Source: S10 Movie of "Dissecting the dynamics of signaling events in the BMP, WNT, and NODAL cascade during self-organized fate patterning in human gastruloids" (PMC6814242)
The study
The authors grow human embryonic stem cells as flat, disc-shaped micropatterned colonies, treat them with BMP4, and measure signalling activity and cell fate across the colony over time.

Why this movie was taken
It is one of a set in which the BMP inhibitor LDN193189 is added at different times or not at all. Here, ESI017 cells with GFP inserted at the endogenous β-catenin locus received 50 ng/ml BMP4 at 0 h and 200 nM LDN193189 at 11 h. Grey level is GFP-β-catenin. Only nonmembrane signal is shown, as the readout of WNT signalling; pixels classed as membrane are masked out, as is everything outside the colony mask (black). One colony, 700 µm across; spinning disk, 20X, 5 z-slices, maximum projection, one time point every 30 min. Caption: 2–46 h after BMP4 (Methods say 3–47 h). LDN addition should fall near frame 19 by the caption times. No printed clock or scale bar.

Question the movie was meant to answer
When BMP signalling is blocked at 11 h, how does nonmembrane β-catenin change over time, and where in the colony?

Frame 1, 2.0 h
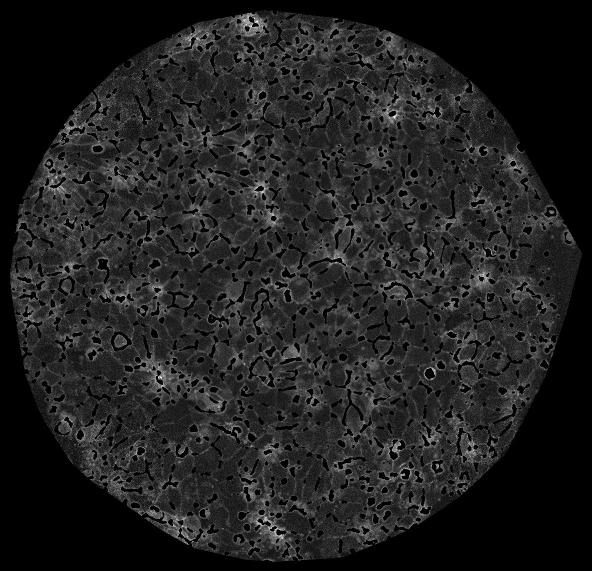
These human embryonic stem cells form an epithelial disc in which β-catenin does two jobs. Most of it binds E-cadherin at cell-cell junctions; the free cytoplasmic pool is continually phosphorylated by the destruction complex and degraded. WNT ligand stops that destruction, so β-catenin accumulates and enters the nucleus to drive TCF target genes, including mesendoderm genes such as Brachyury. Earlier work shows that BMP4 induces WNT ligands, that WNT induces NODAL, and that the responses become patterned from the colony edge inward. LDN193189 blocks BMP type I receptors, so adding it at 11 h will test whether WNT signalling, once started, still needs BMP.

At 2 h BMP receptors have probably begun signalling, but this reporter cannot show that, and the WNT response is not yet evident. Nonmembrane GFP-β-catenin is low in most cells, with no continuous ring at the margin and no clear centre-to-edge gradient. The brighter patches are scattered and often radiate from masked junctions where several cells meet, so they probably reflect junction-rich cell contacts and membrane signal the mask missed rather than local WNT activation. A few rounded cells outlined by the mask may be dividing. This is effectively the baseline for later changes.

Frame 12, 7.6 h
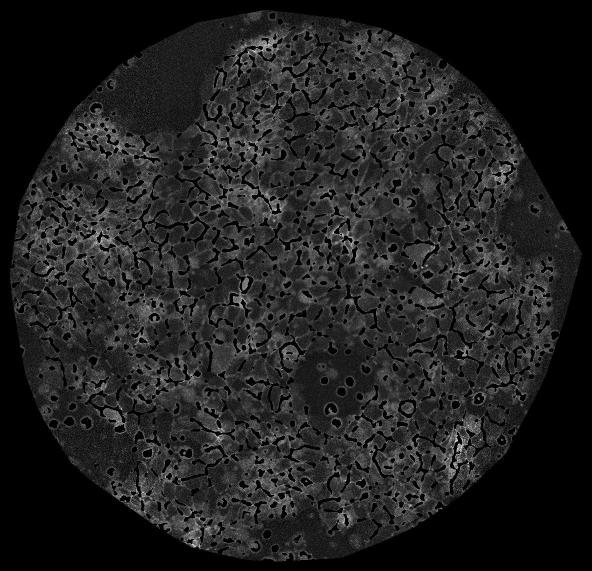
The epithelium is pulling back from parts of its margin while the WNT response remains weak and unpatterned. A notch begins opening at one edge by about 3-4 h and then widens inward. Smaller gaps form elsewhere along the rim, and a dark patch inside the disc enlarges until rounded bodies lie in it, perhaps loose or dying cells. These areas lack junctions and show only featureless background, so they are probably bare substrate rather than cells with low β-catenin, though very flat or out-of-focus cells cannot be excluded. Junctional tension outpulling adhesion to the micropattern would explain the retraction; LDN cannot, because it has not yet been added.

Nonmembrane GFP-β-catenin is modestly higher in patches, especially near one flank and beside the notch, but forms no continuous ring. Cell crowding, with thicker tissue and more unmasked junctional signal, could account for this as well as early β-catenin stabilisation. From here on, low signal within gaps should not be read as low WNT.

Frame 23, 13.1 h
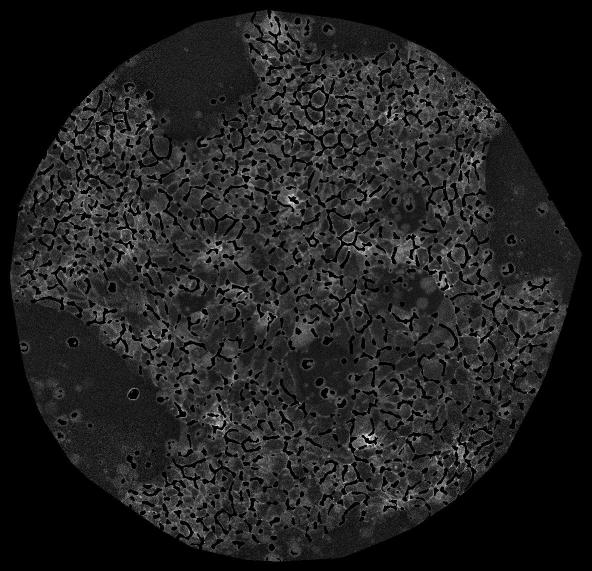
The epithelium keeps reorganising mechanically, while the β-catenin response still forms no ring. Sheet tension is probably winning against adhesion at several margins: a gap on one flank grows into a large bay, the opposite gap widens, and another rim segment lets go at about 10 h. Cell cover falls from about 88% of the disc at 8 h to 83% by 13 h. The notch, bay and opposite gap all begin before LDN, but the last rim release may not: all four sibling colonies of this LDN series jump slightly between 9.6 and 10.1 h, probably when medium was handled for the 11 h addition, and the release falls in that step. The movement also goes both ways, since cells along one side of the first notch advance into it while its other side retreats. The original interior hole shrinks as smaller ones open elsewhere, so the sheet is still fluid.

Cells also elongate around a few bright foci, some lasting for hours, like rosettes. These are probably sites of pulling or constriction where junctional GFP-β-catenin escapes the mask, rather than WNT hotspots.

About 2-3 h after LDN, nonmembrane signal in cell-covered tissue stays within a few per cent of its earlier level. LDN should act on BMP receptors quickly, but WNT ligand and β-catenin lie downstream, so their response may lag.

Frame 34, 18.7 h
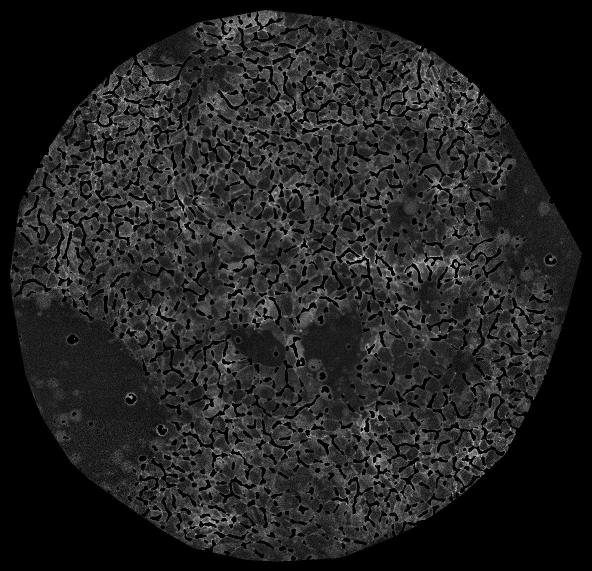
The sheet switches from net retreat to net spreading at about 14-15 h, re-covering part of the substrate it lost. The large bay first keeps growing, from about 23,000 µm² at 13 h to 30,000 µm² by 15-16 h, so tension still dominates there while cells already close most of the first notch from its inner side and flanks. After about 17 h the bay also fills, mainly at its lower end, and the opposite gap narrows; total cell cover recovers from 83% to about 89%. Crawling edge cells, flattening and perhaps growth now probably outweigh sheet tension. Re-spreading follows LDN, but had begun locally by 13 h, so this colony alone cannot tie it to BMP block. Inside, one hole closes while another opens beside the persistent central hole around 16-17 h, leaving a narrow cell bridge that probably bears tension.

Most bright foci disperse, the longest-lived after 17.7 h, which fits transient constriction better than fixed WNT sources. Nonmembrane β-catenin is now more even across the epithelium, only about 3% brighter than at 13 h, with no edge ring. Nearly 8 h after LDN, no collapse is evident, but with so weak a prior response, this does not yet show that WNT is independent of BMP.

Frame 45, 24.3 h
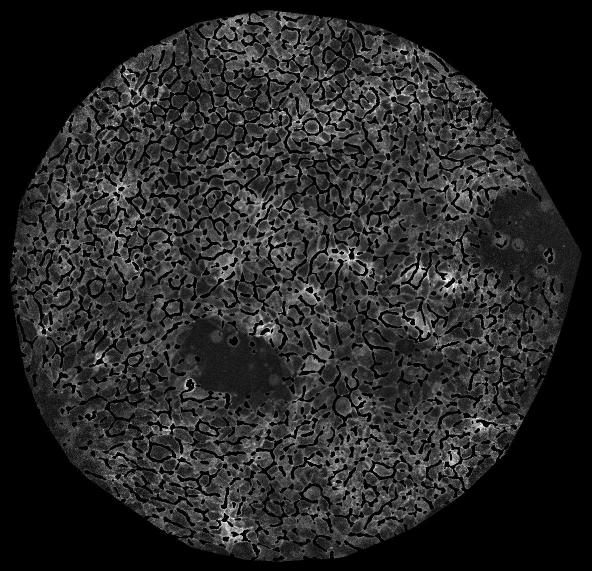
The epithelium has almost healed the large bay, and is moving space around inside the disc as it does so. Cells re-cover the bay at about 3,500 µm² per hour until about 20 h and somewhat faster afterwards, filling it by 24 h except for a thin, dim fringe at the rim, where they may be very flat. The first notch's remnant closes too, but the opposite gap persists after narrowing. Around the central hole, cells close in until it seals at about 23-24 h; a small hole beside it opens and largely closes. The neighbouring hole instead grows, and its margin shifts toward the former bay, so advancing cells there probably pull the sheet behind them.

New bright foci appear by 22-24 h, with masked junctions converging on them, again more like constricting contacts or crowded cells than WNT sources.

Thirteen hours after LDN, nonmembrane β-catenin in cell-covered tissue has risen by about 14% since 18.7 h, without a ring or inward front. Most of that arrives as one step between 20.7 and 21.2 h, which sibling colonies that had LDN from the start or never also show, so it probably reflects medium handling or refocusing rather than a WNT response. BMP block has not lowered the signal, but this interval does not show a real rise either.

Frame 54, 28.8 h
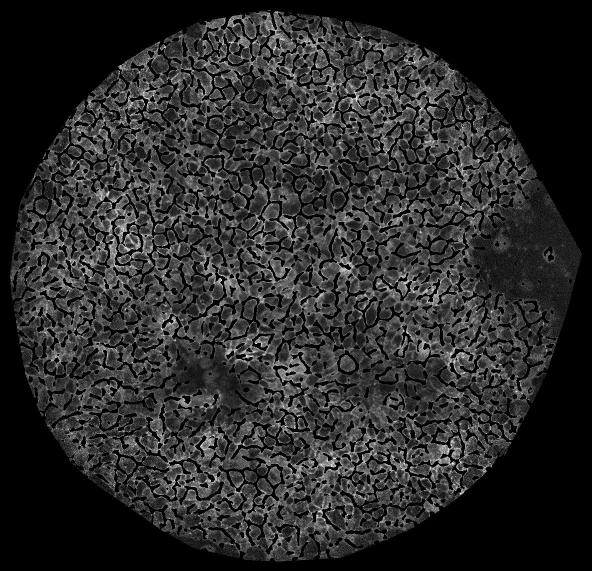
The epithelium has nearly sealed its last large interior hole, while at the rim gap it loses ground before starting to recover it. Around the hole, cells advance first from the side nearest the previously healed central hole, then close in faster after about 27 h, leaving a small dim remnant. Crawling, flattening and perhaps growth could all drive this; a contractile cable at the hole's edge is possible, but actomyosin is not labelled. The rim gap widens by about half until 27 h, to roughly 12,000 µm², then begins to shrink, with cells advancing along one flank while the other retreats, so cover there still depends on a local balance between tension and adhesion.

Cells over the earlier healed holes stay dimmer than their neighbours, probably because they are thinner, which reinforces the caution about reading sheet thickness as WNT response. Most bright foci from 24 h disperse, and others flare only briefly, as expected of transient constrictions.

Nearly 18 h after LDN, nonmembrane β-catenin is climbing steadily, about 9% brighter across cell-covered tissue than at 24 h and 40% brighter than at 2 h. The rise is spread over most of the disc and also shows inside cells, away from masked junctions, so leaked junction signal is not its only source. The outer tissue is only slightly brighter than the interior, with no ring or inward front.

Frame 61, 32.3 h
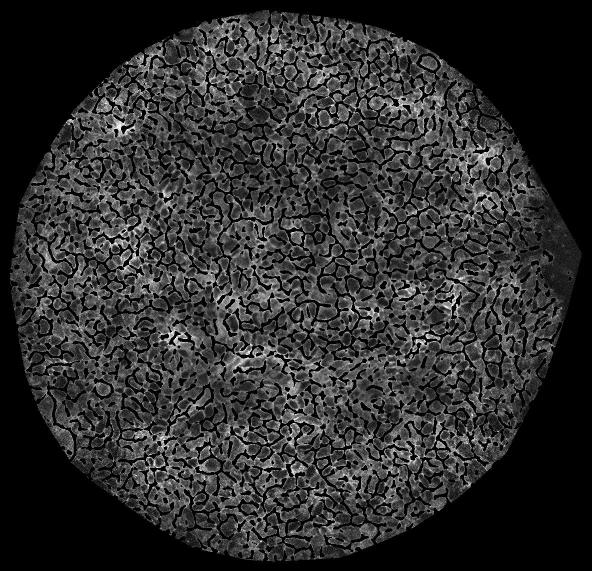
The epithelium closes its last large interior hole and re-covers most of the persistent rim gap, so spreading now outweighs tension on both fronts. Around the hole, cells stretch toward the centre by about 30 h and meet by 31-32 h, leaving a slightly dim, junction-lined patch. At the rim, cells advance slowly until about 30 h, then at nearly 30 µm per hour, leaving a sliver of bare substrate by 32 h. So broad a move over a few hours probably depends more on crawling and flattening than division.

Beside the closing hole, a bright, strongly outlined cell or small cluster shrinks into a compact, curled profile by 31.8 h and is then lost. It may be constricting or being extruded, though neither is proven. Another focus nearby persists for about 3 h.

About 21 h after LDN, nonmembrane β-catenin keeps rising, by about 9% in cell-covered tissue since 28.8 h, so WNT signalling may be building without BMP input. The first part of an outer belt now appears: along the margin from near the rim gap round to the healed first notch, tissue roughly 40-130 µm in from the edge is 25-40% brighter than the interior at the same angle. Elsewhere the signal is patchy, and nothing moves inward. In the refilled gaps, the rise mostly reflects restored cell cover.

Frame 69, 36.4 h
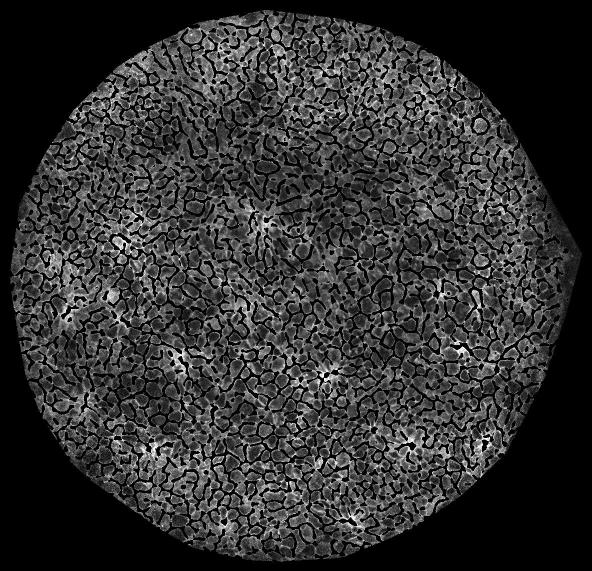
The epithelium, now nearly continuous, shifts from closing gaps to repacking. At the rim gap, cells take most of the remaining bare substrate by about 34 h, then advance little, leaving a small dim fringe that may be very flat cells or substrate. Over the last healed interior hole, the stretched cells give way by 34-36 h to compact, polygonal ones with more complete junctional outlines, as expected if tension relaxes and cells crowd together, though a focus change could sharpen the outlines too. Cells near the opposite margin lengthen into parallel strips by about 36 h, so the sheet still carries local pull.

Bright foci with converging junctions keep appearing. Some last under an hour and others a few hours, again fitting constriction or crowded cells better than fixed WNT sources.

About 25 h after LDN, nonmembrane β-catenin has risen another 7% or so and forms a broad, uneven belt round most of the margin. It is brightest about 60-90 µm in from the edge, on average 15-20% above tissue 160-250 µm in, while the very centre is intermediate. Cells that refilled the rim gap now join it. The interior at that depth has stopped rising while the belt still gains, so the response is becoming spatially graded, but the belt is not advancing inward. Thickness and crowding could contribute.

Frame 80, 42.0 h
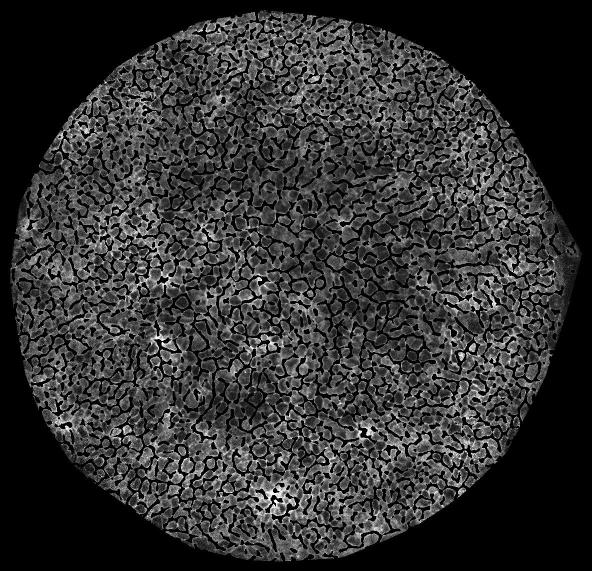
The nearly continuous epithelium keeps repacking, with little further spreading. The parallel, stretched cells near the upper margin give way over several hours to smaller, more compact profiles, so local pull there has probably relaxed as cells crowd together. At the old rim gap, the dim fringe barely changes, apart from a small outlined profile at its tip, perhaps a flat cell or loose body.

Contractile-looking foci still turn over. One flares near the centre at about 38.4 h and is gone an hour later, while another site lower down stays active for most of the interval, either as one long-lived constriction or as repeated ones. Between 39.4 and 40.9 h, a bright interior cell shrinks into an intense compact body, then is lost by 42 h. Extrusion or death is plausible, as is rounding for division.

About 31 h after LDN, nonmembrane β-catenin has levelled off, some 65% brighter in grey level than at 2 h. The outer belt is now essentially complete, though uneven: all round the disc it exceeds the average interior 160-250 µm from the edge, by about 25% overall. Its peak stays some 70 µm in from the edge, so no inward front develops. This fits WNT signalling outlasting BMP input near the edge. Masked junctions are only about 7% denser there than in the interior, so crowding alone may not explain the contrast, though thickness still could.

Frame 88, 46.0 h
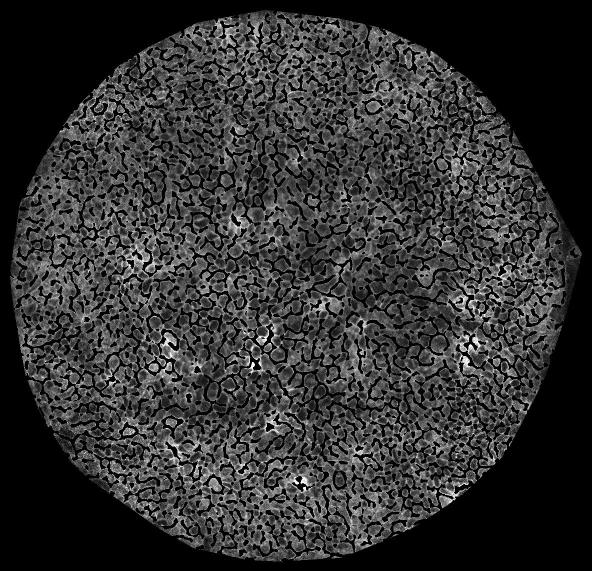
The epithelium stays nearly continuous while pulling its cells into new local arrangements, so most movement is now repacking; the dim fringe at the old rim gap hardly changes. In the dim tissue between the centre and the old-gap flank, cells lengthen into roughly parallel files by about 44.5 h. By 45.5-46 h some form curved files running toward bright foci on that flank, probably under local tension.

The strong focus near the lower margin breaks up by 42.5 h, but foci keep appearing in three interior neighbourhoods, including that flank, through most of the interval. Individual constrictions may be brief, yet some regions seem favoured, perhaps by crowding, tension or folding. Local WNT activation cannot be fully excluded there.

About 35 h after LDN, nonmembrane β-catenin holds its plateau. The outer belt remains but softens, as the lower outer tissue dims modestly after about 44 h and the interior rises a little, and it has not moved inward. In the sibling colony that never received LDN, the belt instead forms farther in, about 130 µm from the edge, then the signal fills the centre and the outermost cells stay dim and large. Here the edge cells remain bright and compact, as expected if the extraembryonic edge fate needs BMP for longer; amnion-like edge cells are reported to require BMP past 24 h (PMC9106331). So blocking BMP at 11 h leaves the signal high but probably keeps it at the edge.

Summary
In these stem-cell discs, BMP4 is known to induce WNT, which stabilises free β-catenin; junctional β-catenin meanwhile couples cells mechanically. Both roles shape this movie. At 2 h nonmembrane GFP-β-catenin is low, with only scattered patches. The epithelium begins leaving its margin by 3-4 h, before LDN, and cell cover falls to about 83% by 14 h, probably because tension exceeds adhesion. Cells then re-spread: they nearly cover the large bay by 24 h, close the last large interior hole by 31-32 h, and mostly fill the persistent rim gap by 34 h. Afterwards the sheet mainly repacks, while bright, contractile-looking foci come and go. Nonmembrane signal in cell-covered areas hardly changes until about 20 h, climbs steadily from about 24 to 36 h, then levels off some 65% above its 2 h grey level. From about 32 h a broad outer belt forms; it is essentially complete by 39-42 h and softens after 44 h.

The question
After BMP block at 11 h, nonmembrane β-catenin does not collapse; it rises many hours later, most strongly in an uneven belt peaking some 60-90 µm from the edge, up to 25% above the interior. The belt does not move inward. Compared with sibling colonies at the same starting brightness, the mean rise (about 33 grey levels) is close to that without LDN (34-37) and larger than with LDN from 0 h (19). Without LDN the belt forms farther in and spreads to the centre while the edge stays dim. So early BMP signalling is probably enough to start a lasting WNT response, and later BMP probably shapes where it goes. The rise with LDN from 0 h, including a fainter outer belt where junctions are also denser, shows that part of the readout comes from crowding or another BMP-independent change. A shared step near 21 h is probably technical. One colony per condition, without nuclear or TCF readout, limits the conclusion.

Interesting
1. The epithelium retreats from its margin, then recovers. Siblings without LDN and with LDN from 0 h retreat even more, so neither BMP signalling nor its block is needed; colonies of the IWP2 series keep over 90% cover, which points to handling, coating or adhesion. The movement is certain, its cause is not. Image myosin and integrin adhesions, vary the coating, and inhibit ROCK.

2. With BMP blocked from 11 h, edge cells stay compact and bright, whereas without LDN they become large and dim. BMP may push edge cells out of the WNT response and toward an extraembryonic fate, and so displace the belt inward. The difference is clear in these colonies, the mechanism is a guess. Stain for ISL1, CDX2 and Brachyury after LDN at several times, and follow a TCF reporter.

3. Foci with converging junctions recur in some interior neighbourhoods. They could mark apical constriction, crowding or extrusion. Recurrence is fairly clear, constriction is probable, and local WNT activation remains possible. Image ZO-1, myosin and a TCF reporter in unprojected z-stacks, and use laser cuts to test tension.

